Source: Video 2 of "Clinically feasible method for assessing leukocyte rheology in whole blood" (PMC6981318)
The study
The authors draw fresh human whole blood through a silicon microchannel chip designed to mimic the human microvessel network, and compare blood collected in heparin only with blood collected in EDTA-2Na + heparin. EDTA-2Na scavenges Ca2+ and Mg2+.

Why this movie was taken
It is the EDTA-2Na + heparin sample, paired with a heparin-only sample from the same donor (Video 1), a 30-year-old healthy male current smoker. Blood was pulled through under a constant vacuum of 30 cmH2O. No dyes or fluorescent markers are described; a silicon dioxide film on the chip gives phase contrast for seeing unstained cells. The single view shows two horizontal rows of narrow parallel channels; by design each capillary is 60 µm long, 7 µm wide and 4.5 µm deep. The caption calls the areas where cells may adhere the terrace. Flow direction, frame interval and magnification are not stated, and no clock or scale bar is visible in the two frames seen.

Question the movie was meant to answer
How do blood cells, especially leukocytes, behave on the terrace and in the capillaries in blood with this anticoagulant mixture?

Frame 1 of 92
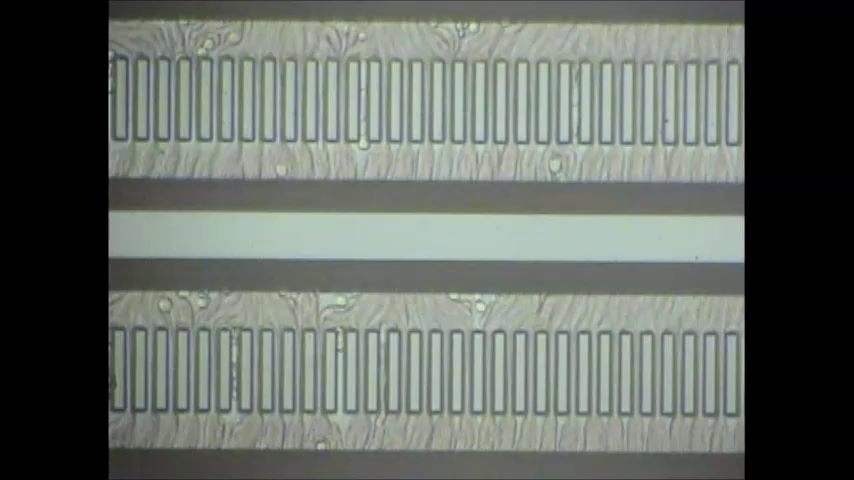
Whole blood is being pulled through a silicon model of capillaries, and most of it is probably passing freely. Erythrocytes, by far the commonest cells, fill the terraces as streaked streams that converge on the slits between the rectangular pillars. These slits are the 7 × 4.5 µm capillaries. Erythrocytes fold through such gaps easily, while leukocytes, stiffer and nucleated, must deform and can hold up flow.

EDTA removes the Ca2+ and Mg2+ that integrins need for firm leukocyte adhesion and platelet aggregation; heparin alone leaves these ions in place. The movie therefore probes how leukocytes deform and pass when cation-dependent sticking is suppressed.

About a dozen round, pale cells, probably leukocytes, sit mostly on the upper terrace of each row, and erythrocyte streams bend around several of them. In the lower row, one cell is squeezed into a capillary mouth, and the clear lumen beyond it suggests that it is holding erythrocytes back while plasma may still pass. In the upper row, a rounded cell lies at a capillary's lower end, perhaps leaving, which hints at downward flow. A few capillaries hold granular material, one along its whole length, too long for a single leukocyte; cells in file or platelets are possible. One frame cannot separate adhesion from slow transit.

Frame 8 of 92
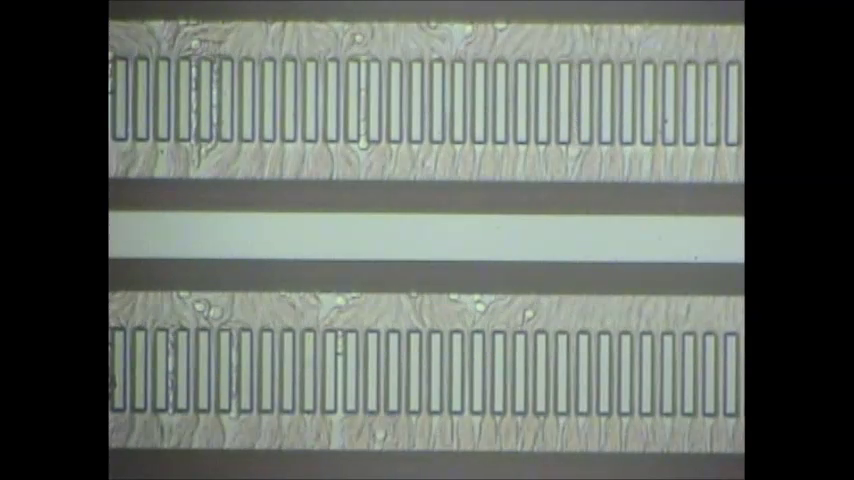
Leukocytes are moving from the terraces through the capillaries, so most of the crowding is slow transit rather than permanent sticking. In the lower row, the large round cell near one end of the upper terrace reached the capillary beneath it, which then filled with granular material along its length. Farther along that row, a similarly filled capillary has cleared, and a round cell now lies on the terrace below it, probably the leukocyte that passed. Round cells on the lower terraces also drifted away from the slits, supporting downward flow.

The granular threads therefore seem tied to leukocyte passage. A slow leukocyte probably holds erythrocytes in file, making them individually visible, although a thinly stretched cell or platelets remain possible. In the upper row, one such capillary cleared while two filled beside a dwindling leukocyte cluster.

Two plugs outlasted these transits. The upper-row cell at a capillary's lower end, which I had suggested was leaving, did not move at all. The lower-row mouth cell crept only about 3 µm deeper, so it is very slow rather than fixed. With divalent cations scavenged, stiffness or size could hold them; residual adhesion is not excluded.

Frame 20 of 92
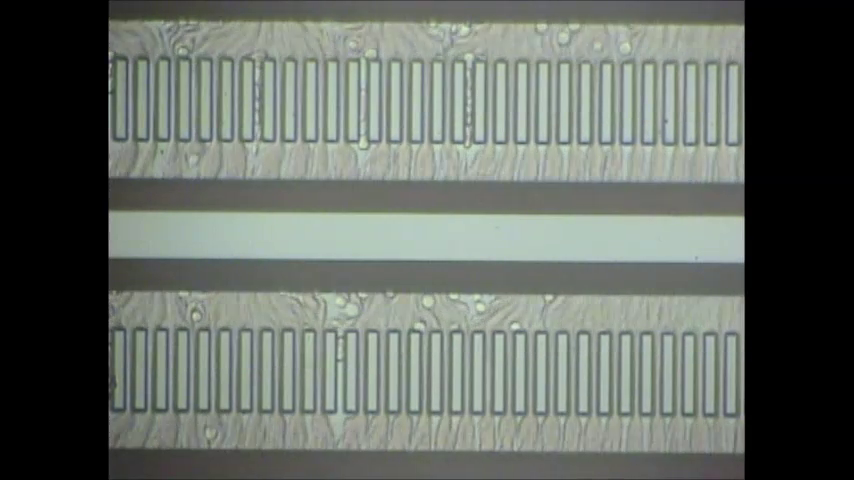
Leukocytes are going through one at a time, and their transit speeds differ widely. In both rows, granular capillaries cleared and a single round cell then lay on the terrace below, which makes downward flow firm. In the lower row, one of the paired leukocytes probably entered a capillary early and held it for most of the interval. In the upper row, two neighbouring threads released their leukocytes several frames apart, the second only as the interval ended. The lower-row plug, in contrast, advanced only about 4 µm in the same time. A leukocyte of typical volume (roughly 200-400 µm³) would fill only about 6-13 µm of this lumen, so the 60 µm thread is probably mostly slowed erythrocytes. Differences in cell size, cortical stiffness or activation could set the delay.

Leukocytes are also accumulating upstream. Two have rested against pillar tops in the lower row, where flow divides and pressure could hold them without integrin bonds. Both long-lived plugs persist: another leukocyte has reached the inlet of the motionless upper-row plug, and more sit in widening, erythrocyte-poor plasma behind the creeping lower one, consistent with flow diverting around it.

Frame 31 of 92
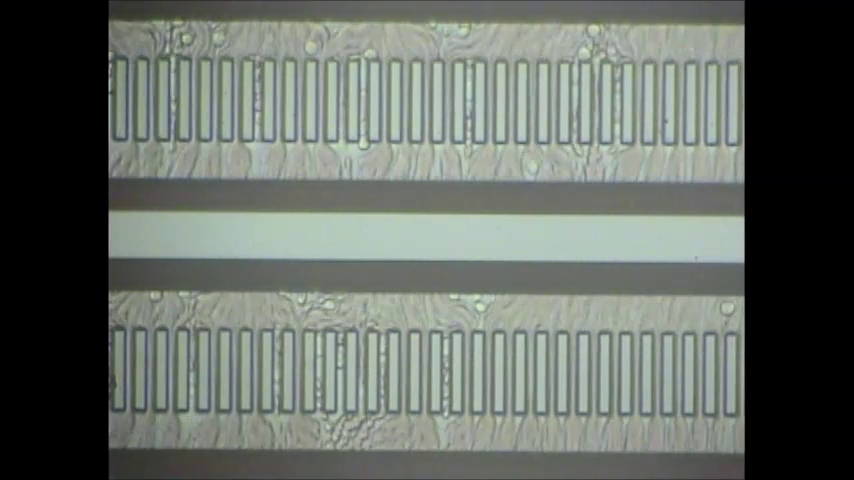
Leukocytes that had queued upstream are now entering capillaries, so slow transits overlap and erythrocyte flow falls locally. In the lower row, the cluster behind the plug spread sideways. One leukocyte settled at the mouth of the adjacent capillary, which filled with a granular thread ahead of it and has stayed filled; more threads then formed nearby. Below these outlets, erythrocytes changed from blurred streaks to separate cells, which means they are moving slowly there. This supports reading the threads as erythrocytes slowed to the pace of a leukocyte in the same capillary.

The leukocytes on the lower-row pillar tops have gone, and a round cell appeared briefly on the terrace below, so flow pressure probably held them rather than firm adhesion. The plasma pocket behind the plug, which I had described as widening, has largely refilled with erythrocytes as its leukocytes dispersed.

In the upper row, a new cluster has two threaded capillaries beneath it, while two older threads persist. The upper-row plug has not moved. The lower-row plug crept about 6 µm farther down its capillary, and more cells packed in behind it, so slow deformation becomes likelier for that one.

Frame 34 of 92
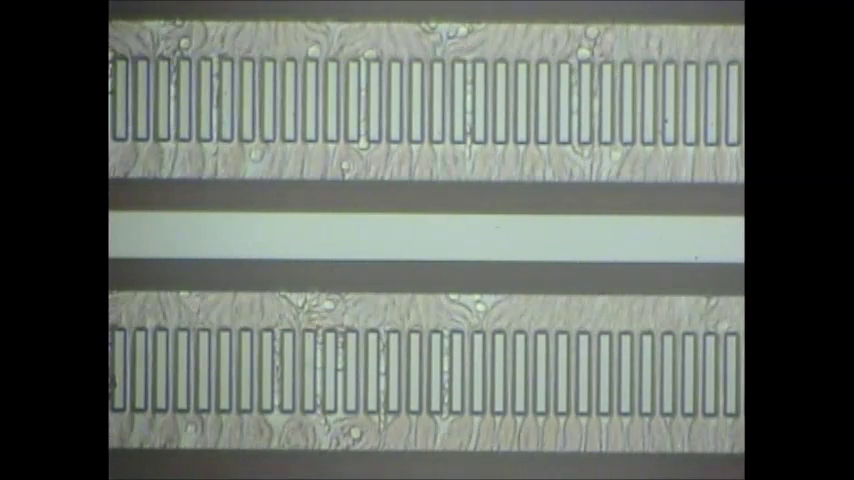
Leukocytes are now emptying several of the overlapping blockages, and one upper-row capillary shows the exit in steps. A round cell bulges from its downstream end with the granular thread still behind it, then rests on the terrace below a cleared lumen. By the time it exits, the leukocyte leads its thread, probably because the erythrocytes ahead of it have already left, while those behind are released with it. The cell rounds up as soon as it is out, as expected when cortical tension restores a squeezed leukocyte's shape. Nearby, another leukocyte travels down to a capillary mouth, disappears into it, and that capillary becomes granular.

A thread beneath the upper-row cluster also clears, leaving a round cell below. In the lower row, the slowed erythrocytes disperse as a round cell appears among them, so flow there has probably partly recovered.

Several older threads persist, as do the motionless upper-row plug and the creeping lower-row one. Because neighbouring leukocytes pass much faster, cell-to-cell differences in size, stiffness or residual adhesion probably set transit time.

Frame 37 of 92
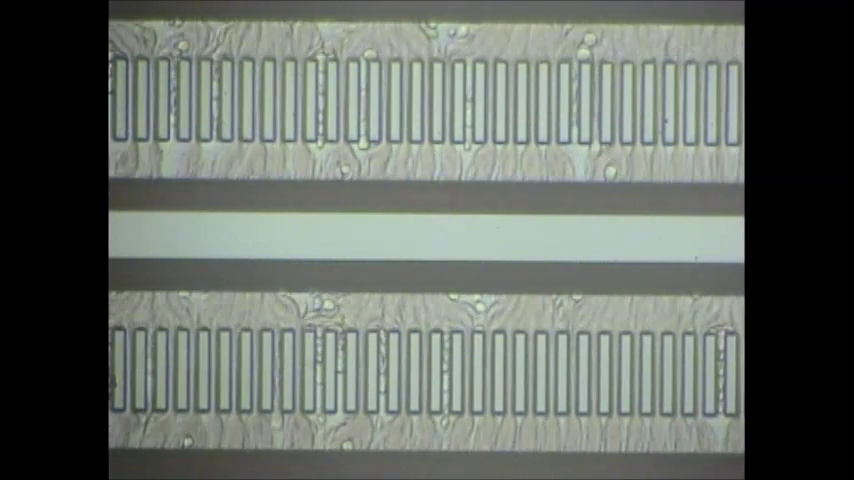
Leukocytes waiting upstream are starting new slow transits as older ones end. In the upper row, one that had rested on a pillar top slipped into the neighbouring capillary: a rounded cell appeared at the mouth and granular material already stretched down the lumen, then a small bulge appeared at the outlet. Pressure rather than a firm bond probably held it on the pillar. The thread lay ahead of the entering cell: a slow leukocyte limits flow throughout its capillary, so erythrocytes already downstream slow to its pace, and those that follow queue behind it.

In the lower row, a capillary near the far end also became threaded, while another cleared, leaving a small rounded cell at its outlet.

Clear, erythrocyte-poor plasma has expanded below some threaded upper-row capillaries, suggesting that plasma leaks past while few erythrocytes emerge. The upper-row plug is unchanged, whereas the lower-row plug keeps creeping by a fraction of a micrometre per frame. Some emerged leukocytes linger near the terrace edge; mechanical retention or residual adhesion could explain this.

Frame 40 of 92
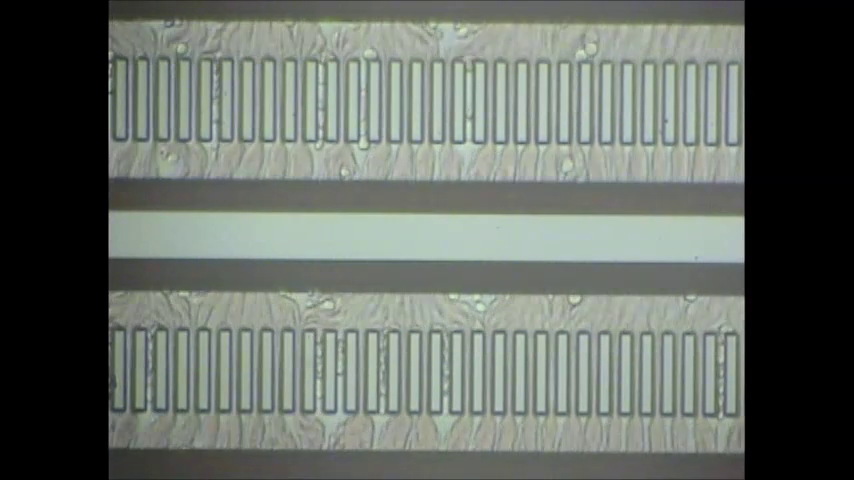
Leukocytes are clearing from several capillaries, but the blockages that remain now pass noticeably fewer erythrocytes. In the upper row, the threaded capillary beside the leukocyte pair empties first, and two round cells lie close together on the terrace below; probably one came from it and one from the adjacent outlet, where a bulge had shown. They drift with the stream, and only one remains. A second thread near that row's end then clears, and a pale, irregular cell appears below it with small dark material alongside, perhaps erythrocytes or platelets leaving with it.

In the lower row, clear plasma pockets open below several persistent threads, suggesting that their slowed cells let plasma leak past. One capillary near the row's end becomes more densely threaded.

Two lower-row leukocytes lingering at the terrace edge have gone, which favours weak or mechanical retention over firm adhesion. One upper-row cell still lingers there, and the upper-row plug stays at its outlet with a leukocyte at its inlet, so residual adhesion is not excluded for either.

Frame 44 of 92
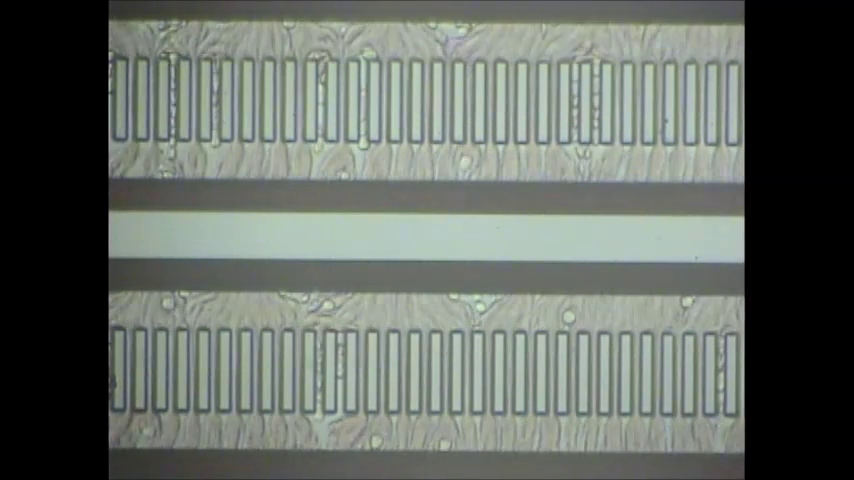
The two neighbouring leukocytes on the upper-row terrace enter adjacent capillaries one after the other, and each capillary soon becomes threaded. Below their outlets, erythrocytes change from blurred streaks to separate cells, so each transit is slowing flow through its own channel. A leukocyte from a pillar top near the row's end does the same slightly later.

Older transits finish meanwhile. Three lower-row threads clear, leaving a round cell below each. The plasma pockets under two of them refill with erythrocytes, which supports the pockets being a reversible effect of slow passage. In the upper row, a thread ends in a pale bulge at its outlet, then a rounded leukocyte lies below.

On the lower row's upper terrace, a leukocyte creeps about one cell diameter toward the slits while erythrocytes blur past. Wall drag or confinement probably slows it, though transient weak adhesion is possible. The upper-row plug remains motionless, so adhesion is not excluded there. Two neighbouring lower-row blockages also remain, but both are advancing: the leukocyte in one is close to its outlet, and the plug beside it has crept about 2 µm.

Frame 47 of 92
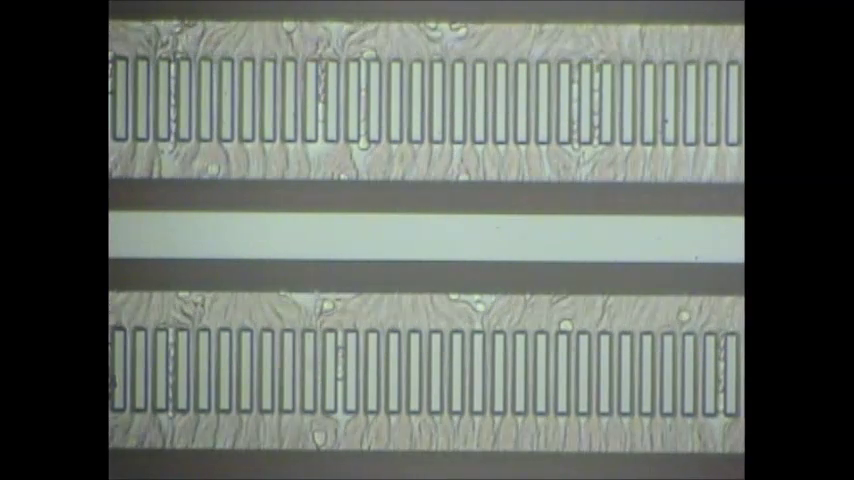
One of the two neighbouring lower-row blockages has given way, so even a prolonged hold there is reversible. Its thread thins and clears, then a large leukocyte, not yet fully round, lies on the terrace below. Firm adhesion is therefore unlikely for that cell; slow deformation is the simpler explanation. The adjacent plug continues its much slower creep, about 1-2 µm, and has not been released by the reopening beside it.

In the upper row, a leukocyte bulges from its outlet, detaches, rounds up and drifts away, leaving a clear lumen. Another thread now has its granular cells confined to the upper part, with a pale stretch downstream. That stretch could be plasma or an elongated leukocyte.

New transits replace these. A lower-row leukocyte leaves the upper terrace, and a nearby capillary then becomes threaded, probably because that cell entered it. The creeping leukocyte reaches a pillar top and stops where flow divides, while another behind it advances slowly. In the upper row, cells in the paired threads are still shifting downstream, but the plug stays fixed, so residual adhesion remains possible there.

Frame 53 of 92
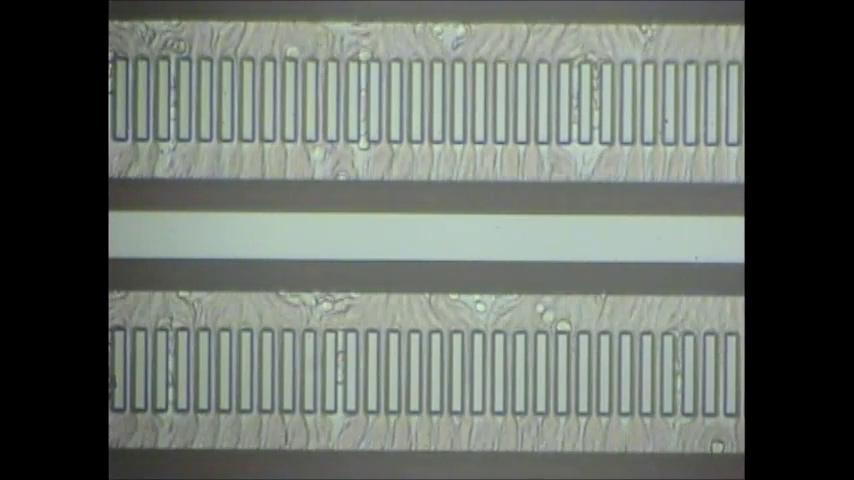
Leukocytes finish two more transits, and one helps resolve the pale stretch I left open in the upper row. That stretch reaches the outlet with granular cells still upstream, then the lumen clears and a round cell lies just below. The stretch was therefore probably an elongated leukocyte leading slowed erythrocytes, though plasma ahead of it could have contributed.

In the lower row, the densely threaded capillary near the end clears and a large, still angular leukocyte appears beneath. It lingers at the terrace edge, perhaps still recovering its shape or held mechanically. The leukocyte that had been advancing nearby descends to the slits and disappears as a capillary there becomes threaded, probably because it entered. The large cell that emerged earlier has drifted off, again arguing against firm adhesion.

More leukocytes queue upstream: one creeps onto an upper-row pillar top, and two approach the cell resting on a lower-row pillar. The upper-row paired threads persist with a plasma pocket beneath them. The lower-row plug, also with plasma below, has moved about 3 µm deeper, as expected of a very slow transit. The upper-row plug alone shows no movement, so stiffness and adhesion stay unresolved there.

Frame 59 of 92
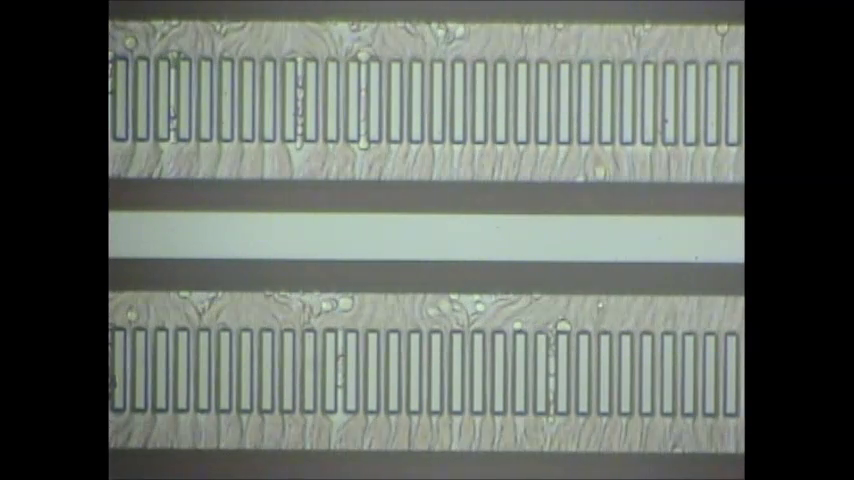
The upper-row paired leukocytes finally get through, one shortly after the other, so their long hold was reversible and slow deformation now explains it better than firm adhesion. The first fills its outlet with a pale bulge while granular cells trail upstream, then rests on the terrace below a cleared lumen. The second repeats these steps, and both drift away. The plasma pocket they shared refills with erythrocytes, again indicating restored cell flow.

In the lower row, two more threads clear, one near each end, and a round leukocyte then appears below each.

New transits begin from the pillar tops. An upper-row leukocyte leaves its pillar and the adjacent capillary becomes threaded; in the lower row, one of the two leukocytes approaching the large resting cell disappears as a capillary there fills. Its companion stops on a nearby pillar. The large cell stays put, perhaps held by divided flow.

Upstream clusters are growing again. The lower-row plug still creeps downstream, now past the middle of its capillary; the upper-row plug is motionless, so adhesion remains possible there.

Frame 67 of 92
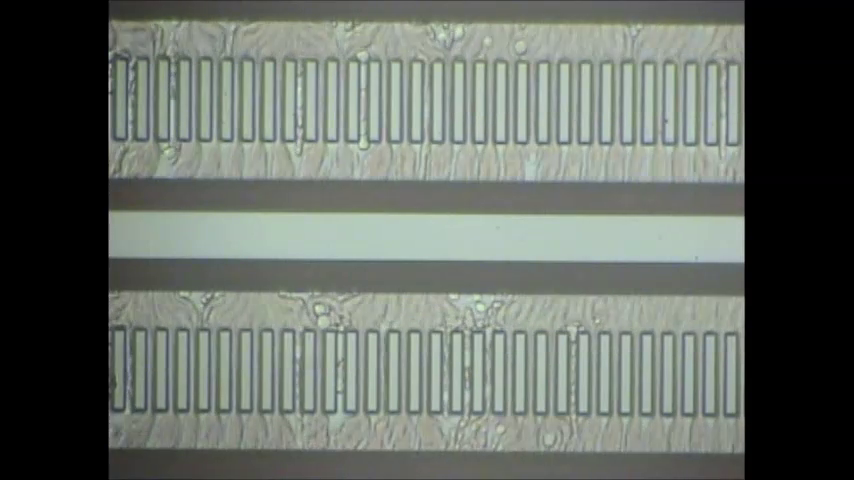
The lower-row leukocyte cluster upstream of the middle slits is feeding neighbouring capillaries in turn, so local blockage builds again. One leukocyte reaches a mouth and a thread forms, a second lodges beside it and another fills; by now three adjacent capillaries are threaded, and erythrocytes above and below them are separately visible, consistent with slowed flow. A short-lived thread nearby has already cleared.

The large lower-row leukocyte, which I had suggested divided flow was holding, slips off its pillar, and the next capillary then becomes threaded. Its long rest was therefore not permanent adhesion. The older thread beside it clears after a plasma pocket opens below, and a round leukocyte appears on the terrace.

Leukocytes near both ends of the upper row, and one at the lower row's end, also leave the terrace as capillaries there become threaded. An upper-row leukocyte rests at its outlet while granular cells remain behind, probably just emerging. The upper-row plug stays in place, leaving stiffness and adhesion unresolved there, while the lower-row plug has advanced about another 4 µm.

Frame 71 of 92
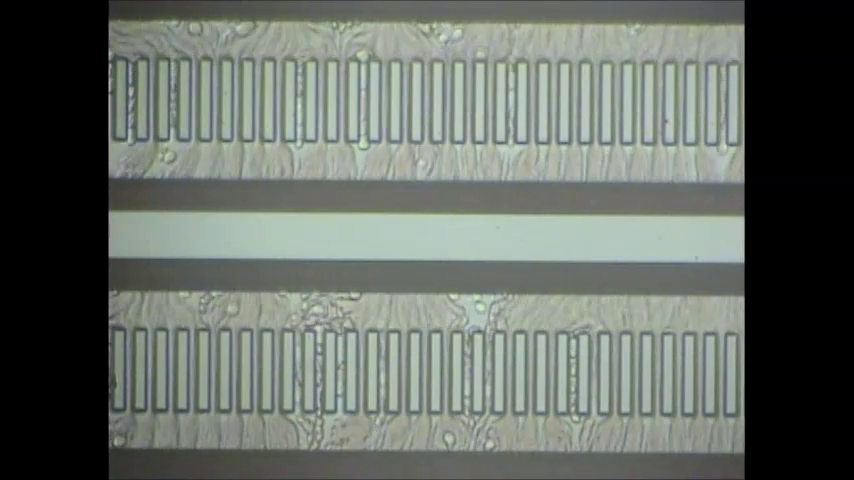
Blockage has become concentrated beside the lower-row plug. One of two large leukocytes above its neighbouring capillary slips into it; that capillary packs with a dense thread, next to an older threaded one. With three adjacent channels obstructed, erythrocytes heap up individually around the remaining leukocyte and emerge below as separate cells, so cell flow there is slow. One obstruction may steer the next leukocyte into its neighbour, but the cluster already waiting upstream could explain the grouping by itself.

At the lower row's middle slits, one of three threads clears and a leukocyte then lies below. The other two persist while the upstream plasma pocket widens, probably because erythrocytes divert to freer channels.

Elsewhere, a brief upper-row thread and one at the lower row's end each clear, with a round cell below. An upper-row leukocyte leaves the terrace as the adjacent capillary threads, and another settles on a pillar top.

One upper-row outlet leukocyte sits clear of its channel, yet the thread behind it remains; a second slow cell may follow, so threads need not reflect single leukocytes. The upper-row plug is fixed and the lower one still creeps.

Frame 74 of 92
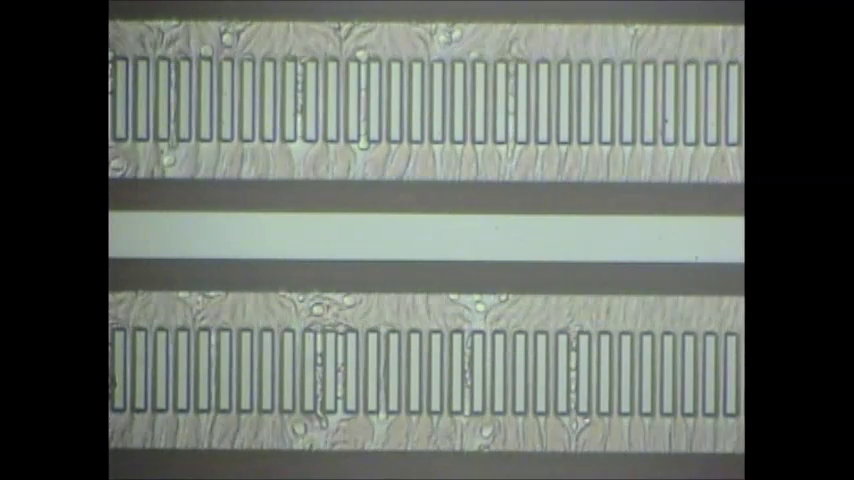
Leukocytes now relieve part of the blockage beside the lower-row plug. The older of its two neighbouring threads clears and a large leukocyte lies on the terrace below. The erythrocytes heaped upstream thin out, exposing the waiting leukocyte, so reopening one channel probably drained the crowd. The dense thread remains, as does the slowly creeping plug, with erythrocyte-poor plasma beneath them.

At the lower row's middle slits, another thread clears above an emerged leukocyte, and the upstream plasma pocket shrinks, supporting local diversion as its cause. Toward one end, a leukocyte descends to the slits and disappears as a capillary there becomes threaded.

In the upper row, both end threads clear. One leukocyte appears irregular below its outlet and then rounds up, consistent with recoil from squeezing. Elsewhere, material projecting from an outlet departs while its thread persists, probably erythrocytes ahead of a leukocyte still inside. Another thread remains behind the leukocyte already outside, which suggests a further slow cell in file. A new arrival settles on a pillar top. The upper-row plug does not move.

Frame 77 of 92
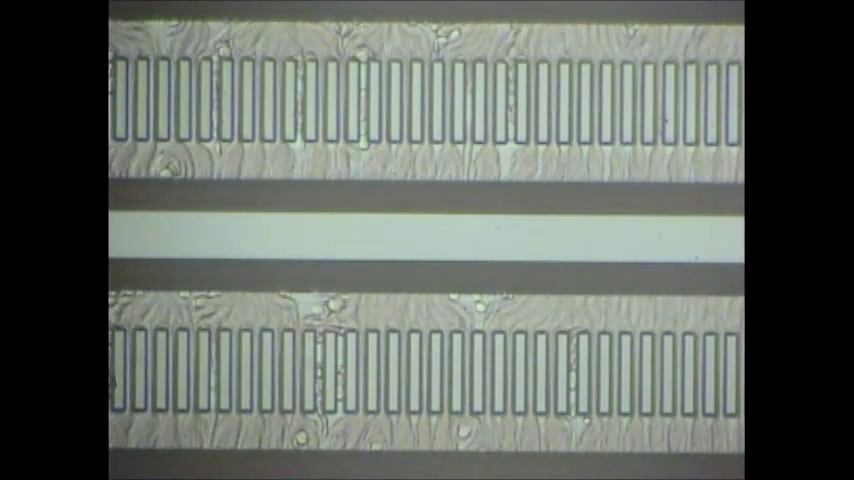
Leukocytes finish several transits quickly while new ones begin, and the lower-row middle slits are now nearly free. The last thread there ends in an outlet bulge, then a large leukocyte lies below; the plasma pocket upstream has not closed, however, perhaps because clustered leukocytes still screen out erythrocytes. A neighbouring thread clears too, and its round cell drifts off.

In the upper row, one pillar-top leukocyte disappears as an adjacent capillary threads, and the cell behind takes its place. Another moves much faster: soon after entering, it is a pale stretch about halfway down a lumen with little granular material, though it has not yet emerged. The thread behind the emerged end leukocyte clears without a distinct second leukocyte, so my suggestion of cells in file there is weakened. That leukocyte moves slowly toward the terrace's far edge while erythrocytes curve around it, an obstacle in the stream.

Beside the lower-row plug, plasma now replaces erythrocytes upstream, consistent with diversion around the two obstructed channels. The plug itself creeps on, while the upper-row plug stays motionless with stiffness or adhesion unresolved.

